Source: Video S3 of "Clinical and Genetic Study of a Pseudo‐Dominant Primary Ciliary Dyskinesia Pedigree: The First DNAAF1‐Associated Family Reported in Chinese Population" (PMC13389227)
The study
The authors examine a Chinese family investigated for primary ciliary dyskinesia, an inherited disorder of motile cilia, using exome and Sanger sequencing, chest and abdominal imaging, electron microscopy and high-speed video of nasal cilia.

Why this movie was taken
It is one of five videos of nasal cilia from different family members, including an unaffected one. This one is from individual II:2, a 40-year-old woman (the proband), homozygous for the DNAAF1 variant c.1930A>T (p.Arg644Ter). It is a single greyscale view of nasal cilia with no colour marker, scale bar or printed clock. Frame rate, playback speed, magnification and scale are not stated; the file has 183 frames.

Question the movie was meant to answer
Do the nasal cilia of this person move, and if so how, how much, and in which parts of the field?

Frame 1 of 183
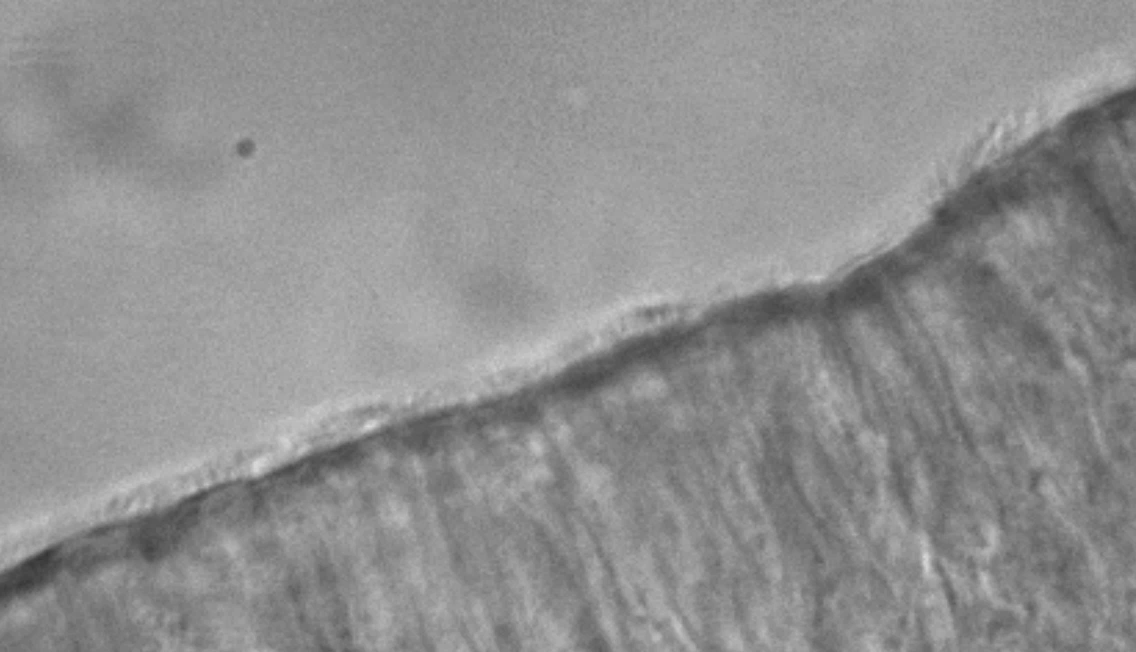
The tissue is a strip of nasal respiratory epithelium seen edge-on: tall columnar cells stand side by side, their long axes and borders showing as streaks that run down from a dense apical band, where basal bodies and the apical cytoskeleton normally anchor the cilia. A thin fringe of cilia projects from that band into the fluid. In healthy airway, outer and inner dynein arms use ATP to slide neighbouring axonemal doublets, bending each cilium in a fast power stroke and a recovery stroke, and coordinated neighbours sweep mucus along.

DNAAF1 works in the cytoplasm, helping to preassemble those dynein arms before they enter the cilium. From other work, its loss leaves cilia built but short of both arms and usually immotile. The movie asks whether this homozygous p.Arg644Ter carrier, if the file match is right, has any beating left.

The cells have made cilia: separate shafts lean from the raised shoulder beyond the dip in the surface, while elsewhere the fringe is low and poorly resolved, perhaps because cilia lie flat, are sparse or are out of focus. One frame cannot separate stalled cilia from beating ones caught mid-stroke. The small round particle in the fluid may later report flow.

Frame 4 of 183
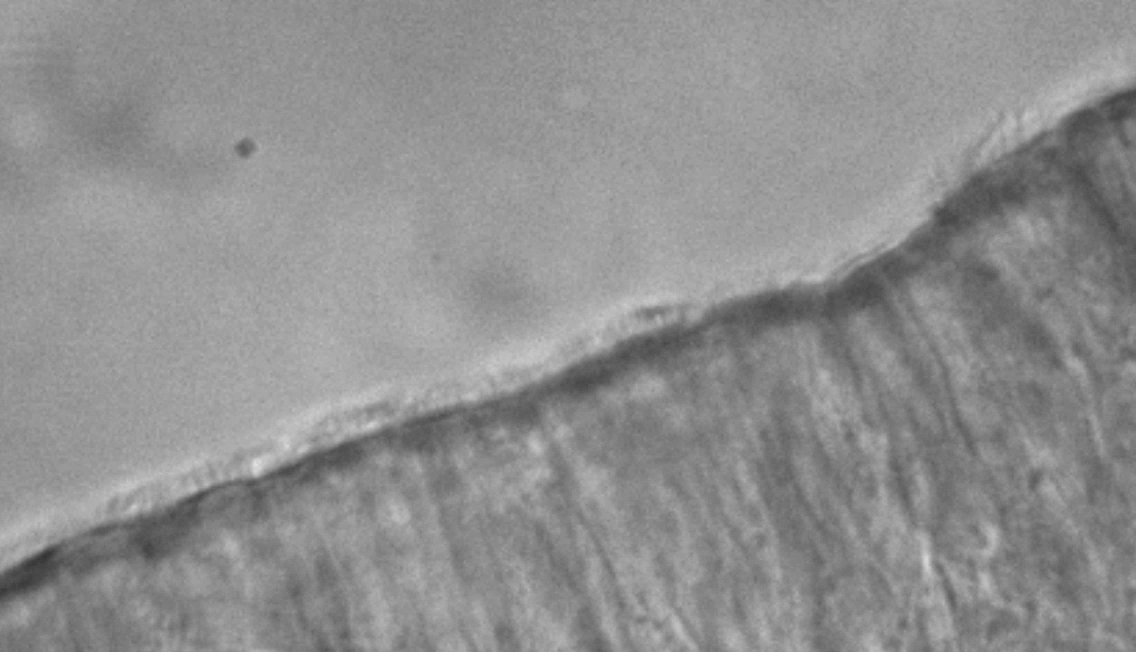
Two patches of cilia are already changing posture over these three frame steps, while most of the epithelium shows no beat. On the slope, a low arch of cilia begins to sink toward the apical band by the fourth frame. On the raised shoulder, the resolved shafts rearrange from frame to frame. Both changes are about twice the frame noise, whereas the rest of the slope, the dip and the small dense tuft over the apical band stay at noise level.

Local change with a steady apical band points to the cilia themselves, not to tissue drift. Residual dynein activity could bend them, but passive sway or tilting through the focal plane would look the same over so short a time, and no cycle is complete yet.

The quiet fringe elsewhere fits cilia short of dynein arms but does not establish it. Healthy nasal cilia beat at roughly 10 Hz, and at a high recording rate, which is not stated here, three steps could cover only a fraction of one cycle. Later frames must show whether either patch returns to its starting shape.

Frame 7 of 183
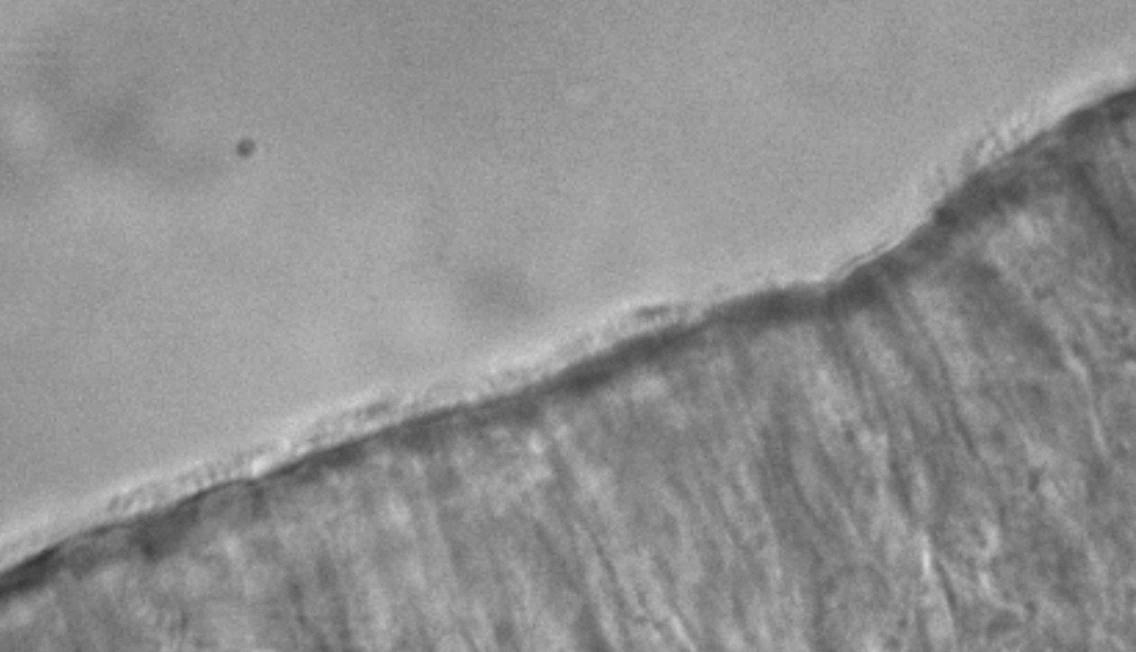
The cilia of two patches keep moving, while those on the rest of the slope and in the dip remain still. On the raised shoulder, several long, separate shafts lean out at the start; they then lose that outline, and by the end the fringe there is shorter and more broken up. On the slope, the low arch goes on sinking and its cilia close up into a darker, flatter tuft by the end of the interval.

The apical band beneath both patches stays put and the dense tuft between them keeps its sharpness, so a shift of the whole tissue or a general focus change is a poor explanation, though shafts tilting out of the focal plane could look the same.

Residual dynein activity in some cilia could bend them, and passive sway remains possible because neither patch has yet shown a return. The movement stays local: it does not spread to neighbouring stretches of the fringe.

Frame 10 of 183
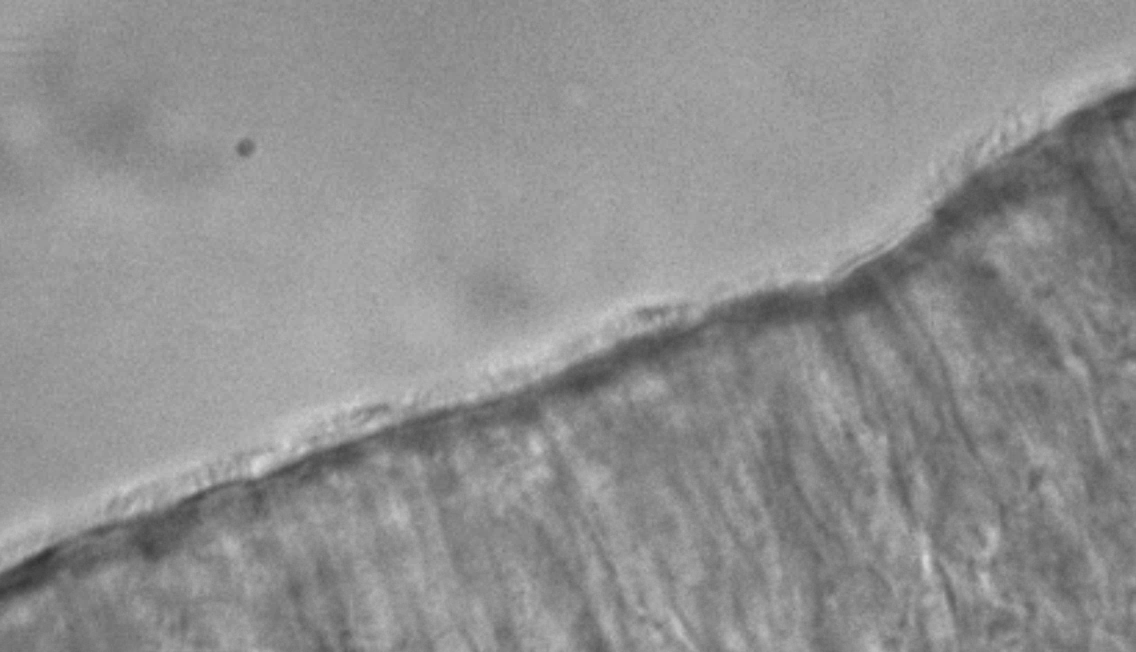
The shoulder cilia show separate leaning shafts again, after the shorter, broken outline at the start of this interval, while the apical band holds its place. This is the first return toward an earlier posture there, which favours local bending by residual dynein activity. One reappearance does not make a rhythm, though, and shafts swaying passively or tilting through the focal plane could look the same.

The slope patch reaches the bottom of its movement: its cilia lie as a dark, compact tuft around frames 8 and 9, then just begin to loosen. The cilia on either side of the patch keep their texture, and no stroke sweeps across the fringe.

Motion is therefore confined to two patches and is shallow. From other work, moving mucus needs many cilia bending fully and in order, so movement on this scale would probably clear little.

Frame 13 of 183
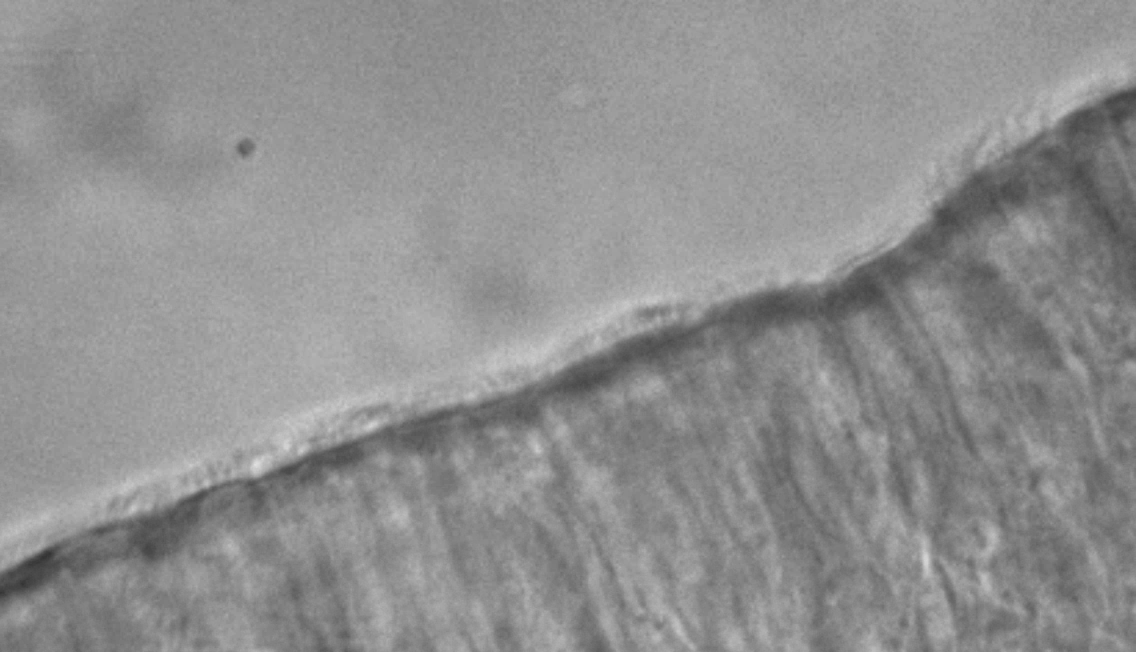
The slope cilia now start to return: their compact tuft loosens and lifts part of the way back toward the low arch they held at the start of the movie. The change is about twice the frame noise, and it follows a sinking phase of similar length, so the patch has probably covered most of one slow cycle in these 13 frames. The shoulder shafts go on shifting their tips while keeping the same general lean.

The rest of the slope, the dip and the dense tuft remain at noise level. Cilia holding one posture there fit axonemes that are built but lack enough dynein arms to slide their doublets.

The two moving patches suggest that some cilia still have working motors. Passive sway is not excluded, because one partial return cannot show a rhythm and the frame rate is unknown.

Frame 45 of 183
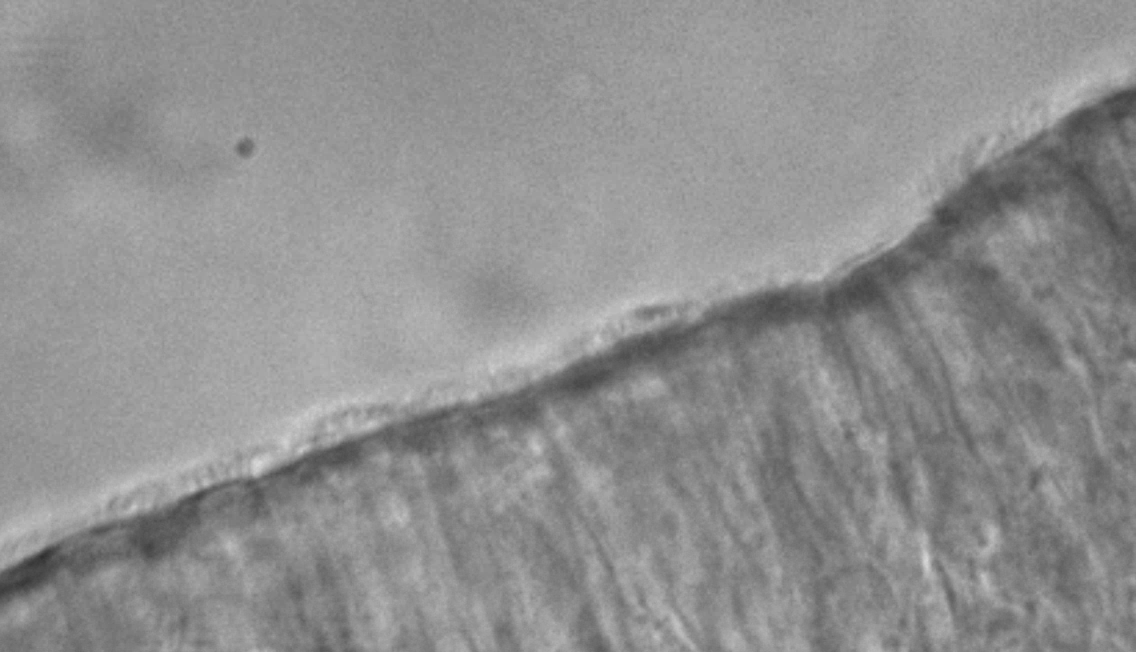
Two patches of this epithelium keep moving, while most cells hold a low fringe of cilia with no power stroke. The slope patch lifts into a low arch around frames 16, 32 and 44 and closes into a darker, flatter tuft around frames 26 and 37. That makes about two excursions, still small and uneven in timing. On the shoulder, the tips of the shafts swing back and forth along the surface by roughly a fifth to a third of a shaft's length, so the shafts stand out and then blur together.

The apical band and the dense tuft between the patches stay steady, so a general focus change or tissue drift cannot produce this. A few dynein arms may still bend some cilia shallowly, though rocking by hidden beating neighbours is not excluded. Most axonemes behave as if they lack enough motor activity to beat.

The round particle has neither drifted nor jittered, even against the slight creep of the tissue, so it is probably stuck to the glass or the optics and says nothing about flow. A fainter rounded body higher in the fluid does wander slowly, without any back-and-forth in time with the patches.

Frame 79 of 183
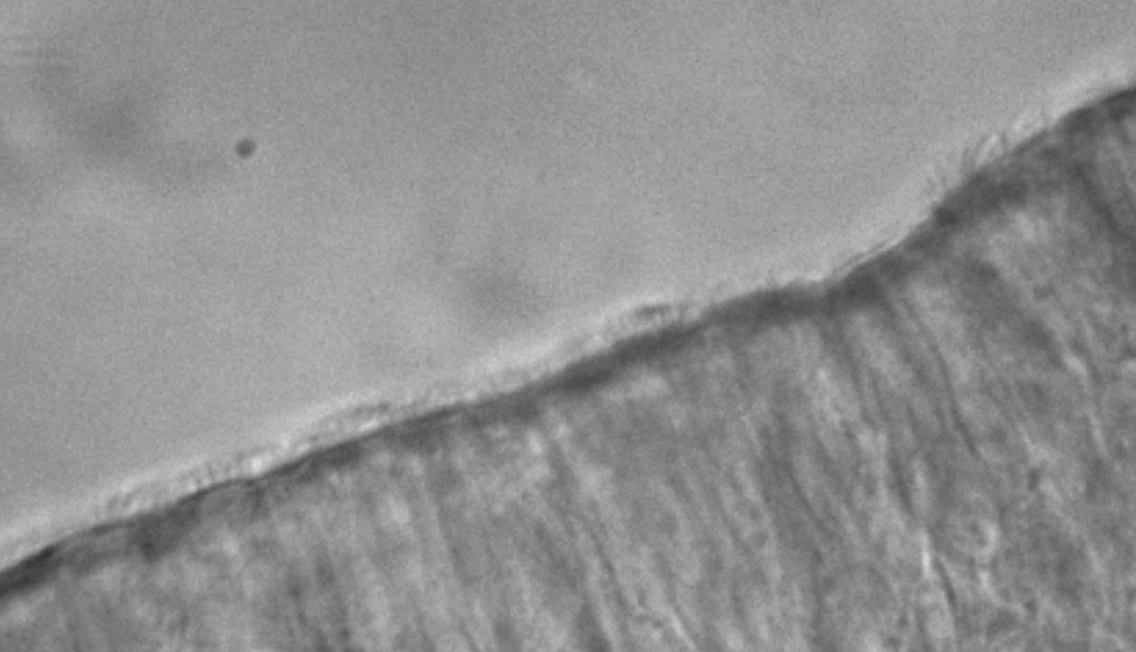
The slope patch now beats regularly: its cilia go from arch to dark, flat tuft and back three times, with tufts near frames 49, 61 and 72 and arches near 55, 66 and 78. The excursion is clearly larger than before. The change starts at the end of the patch nearer the dip and reaches the far end most of a cycle later, so a short wave crosses the patch, or a bend runs along cilia that lie nearly flat. It stops at the patch edges.

The shoulder shafts swing less regularly. A faint third site, just downslope of the dense tuft, brightens and dims about every 20 frames. The dense tuft itself stays sharp and still.

A steady period with ordered timing makes active, dynein-driven bending much more likely than passive sway, and patches with different periods are hard to explain by one hidden source of fluid movement. If so, some dynein arms are still assembled. As a guess, a protein cut at residue 644 would keep its leucine-rich repeats near the front and might work a little, unless its mRNA is destroyed. Small bends confined to patches would probably clear little mucus.

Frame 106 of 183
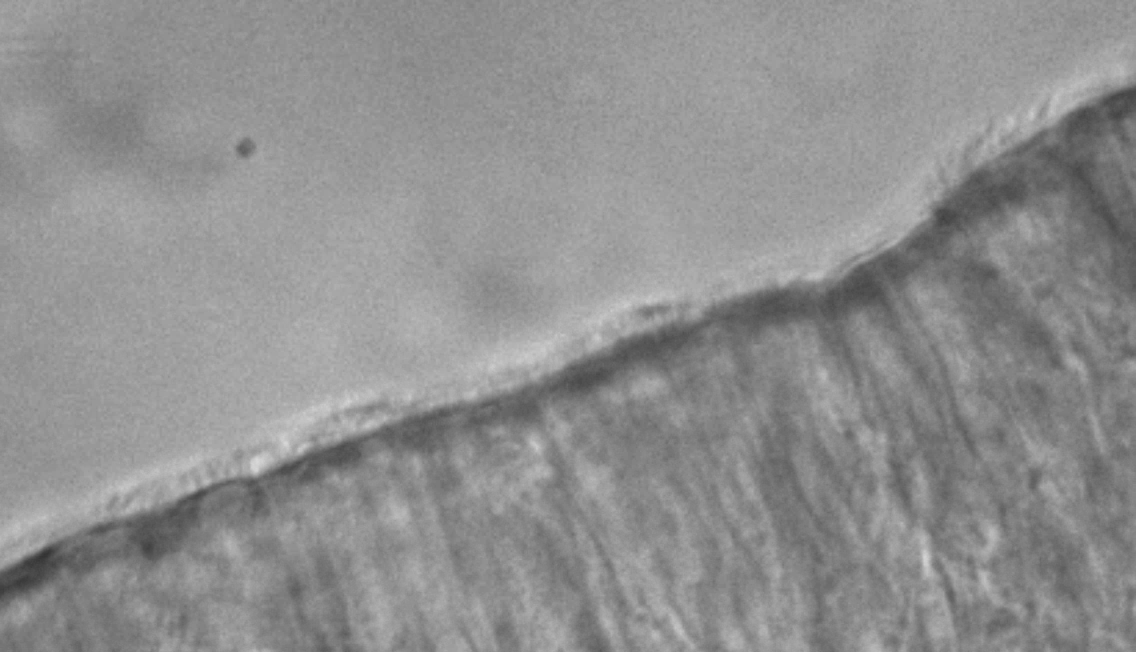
The slope patch loses strength and order in this interval. Its cilia close into a tuft near frame 85, but from about frame 88 the patch as a whole hardly swings, at roughly a third of its earlier size. Small excursions continue inside it: the end nearer the dip still goes from arch to tuft and back in about a dozen frames, while the far end waits longer before its next cycle. The ends no longer keep their earlier timing, so their movements partly cancel, and the dip-side end also swings less. By frame 106 the patch again forms a low arch.

Neighbouring oscillators that are only loosely coupled would slip in this way, whereas one outside source rocking the whole patch should keep both ends together. That favours bending by the cilia's own motors, with few or unevenly distributed dynein arms as the likely reason for shallow strokes.

The shoulder shafts go hazy near frames 84 to 86, then stand apart and swing again. The apical band, the dense tuft and most of the fringe stay put. Without the recording rate, I cannot give a beat frequency.

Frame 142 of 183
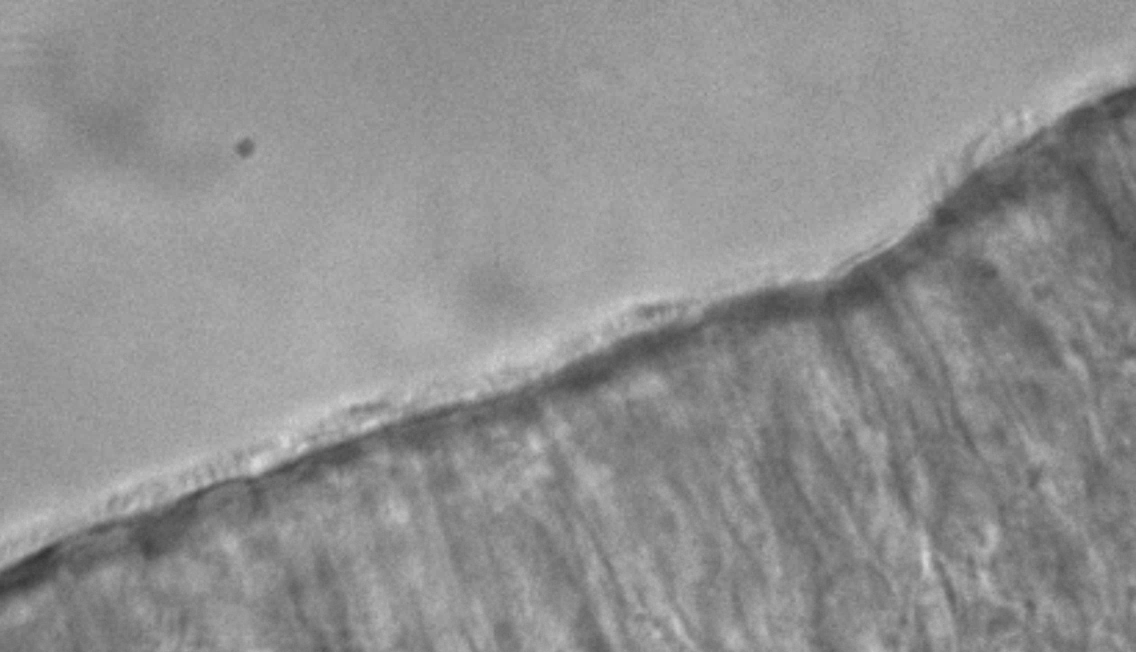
The slope patch recovers its rhythm. After a weak start, its cilia close into a tuft near frame 116, then cycle steadily, with arches near 121 and 133 and tufts near 128 and 140, a period of about 12 frames. The cilia sink over about seven frames and rise over about five, so the lift into the arch is, if anything, the faster phase. The wave from the dip-side end to the far end also returns, with nearly the same delay as before the weak spell.

Recovery without any visible change in the tissue argues against fatigue or damage during filming. It fits cilia whose timing slipped and locked again, driven by a few assembled dynein arms. Rocking by fluid from hidden active neighbours is less likely, since the dense tuft nearby stays still, although it may simply be too stiff to respond.

The shoulder shafts keep swinging irregularly, tips moving along the surface and back. Most of the fringe makes no visible stroke, as expected if a lasting shortage of dynein arms limits these cilia. That link to DNAAF1 is still inference.

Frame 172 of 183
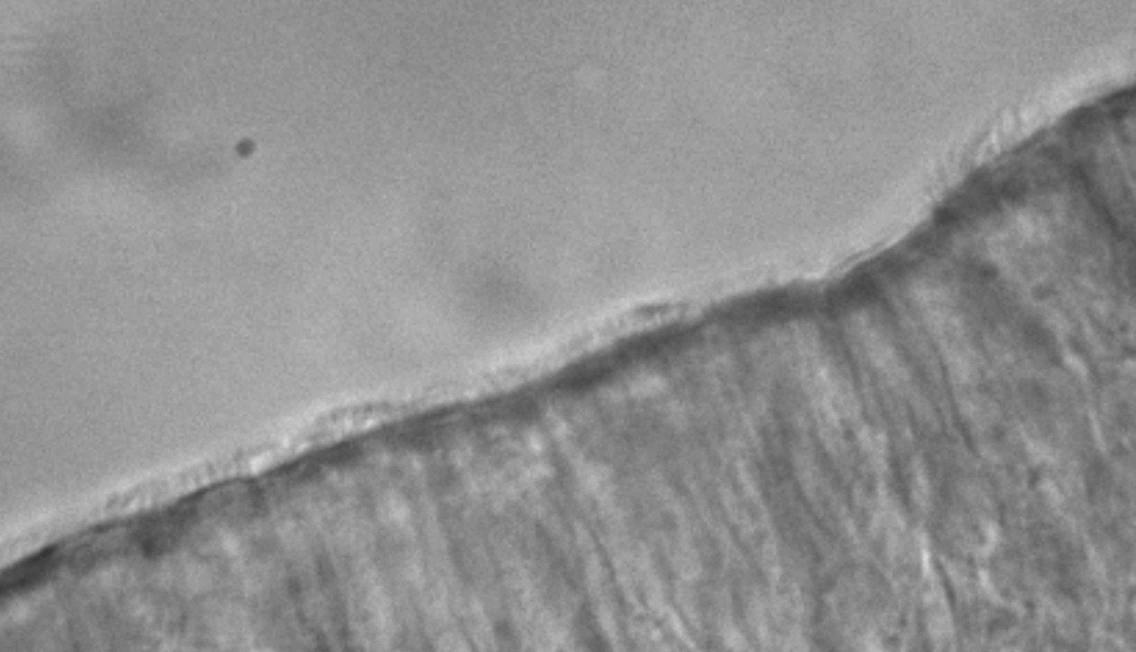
The slope patch keeps its regular cycle: arches near frames 145, 159 and 170, tufts near 152 and 165, again about 12 frames apart and growing a little in size. Each time, the arch breaks up over several frames, the cilia lie as a dark, flattened tuft, and they lift back. The dip-side end still leads and the far end follows, so a short wave keeps crossing the patch without leaving it.

A steady period with a fixed order in space points to an active oscillator, most simply a few dynein arms bending these axonemes shallowly. The difference between rise and fall is too small and the shafts too poorly resolved to assign power and recovery strokes.

The shoulder shafts swing too, less regularly: their tips stand up, lean low and come back over roughly 10 to 20 frames. Neither patch recruits the quiet fringe beside it, so clearance would probably be poor. If the sample is II:2, the truncated DNAAF1 may retain slight function, or some arms may assemble without it; the movie cannot tell which.

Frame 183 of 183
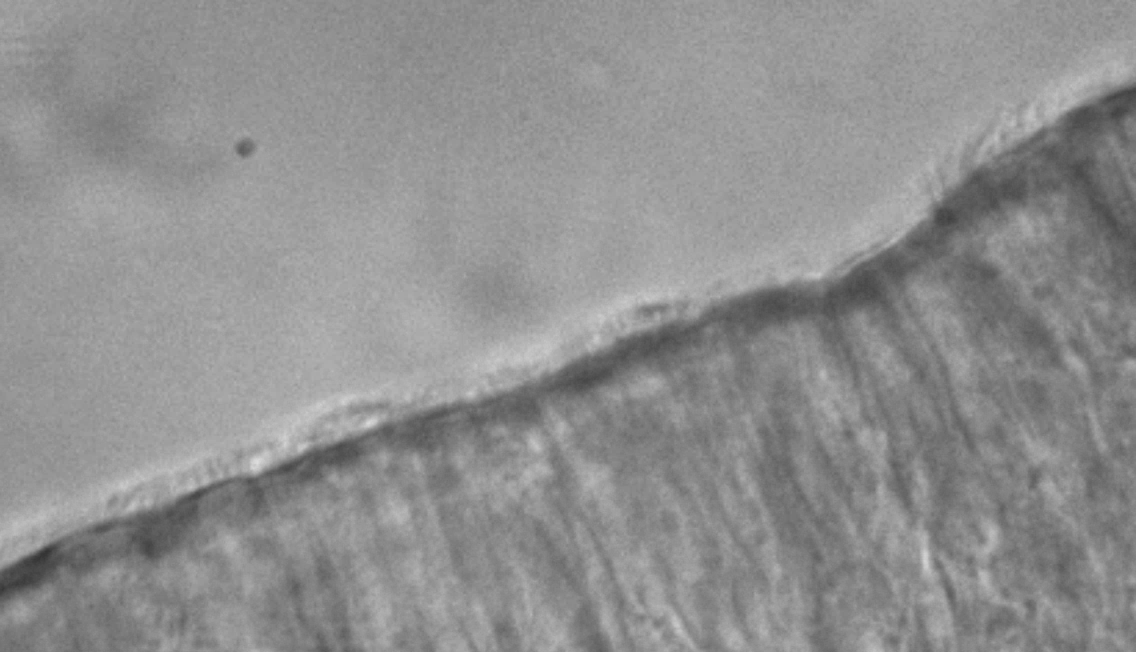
The slope cilia finish the movie with another full cycle, starting from the arch that closed the last interval. The arch breaks up within about two frames, the cilia lie as a dark, flattened tuft through frames 176 to 179, then they rise into nearly the same arch by 182 to 183. This return on the same schedule, about 12 frames, is one of the largest in the movie and strengthens the case for an active driver, most simply a few dynein arms bending these axonemes.

The movement is small in size but not necessarily slow. In the film of the unaffected husband, cilia repeat about every 5.5 frames, so if both were recorded at the same rate, this patch beats at a little under half his frequency.

The shoulder shafts blur, sharpen and swing at their tips, and the rest of the fringe makes no visible stroke. The answer here is therefore patchy, shallow movement with a wave that stays inside one patch, probably poor for clearance. That fits a dynein-arm shortage, but this movie alone cannot tie it to DNAAF1 or confirm whose cells these are.

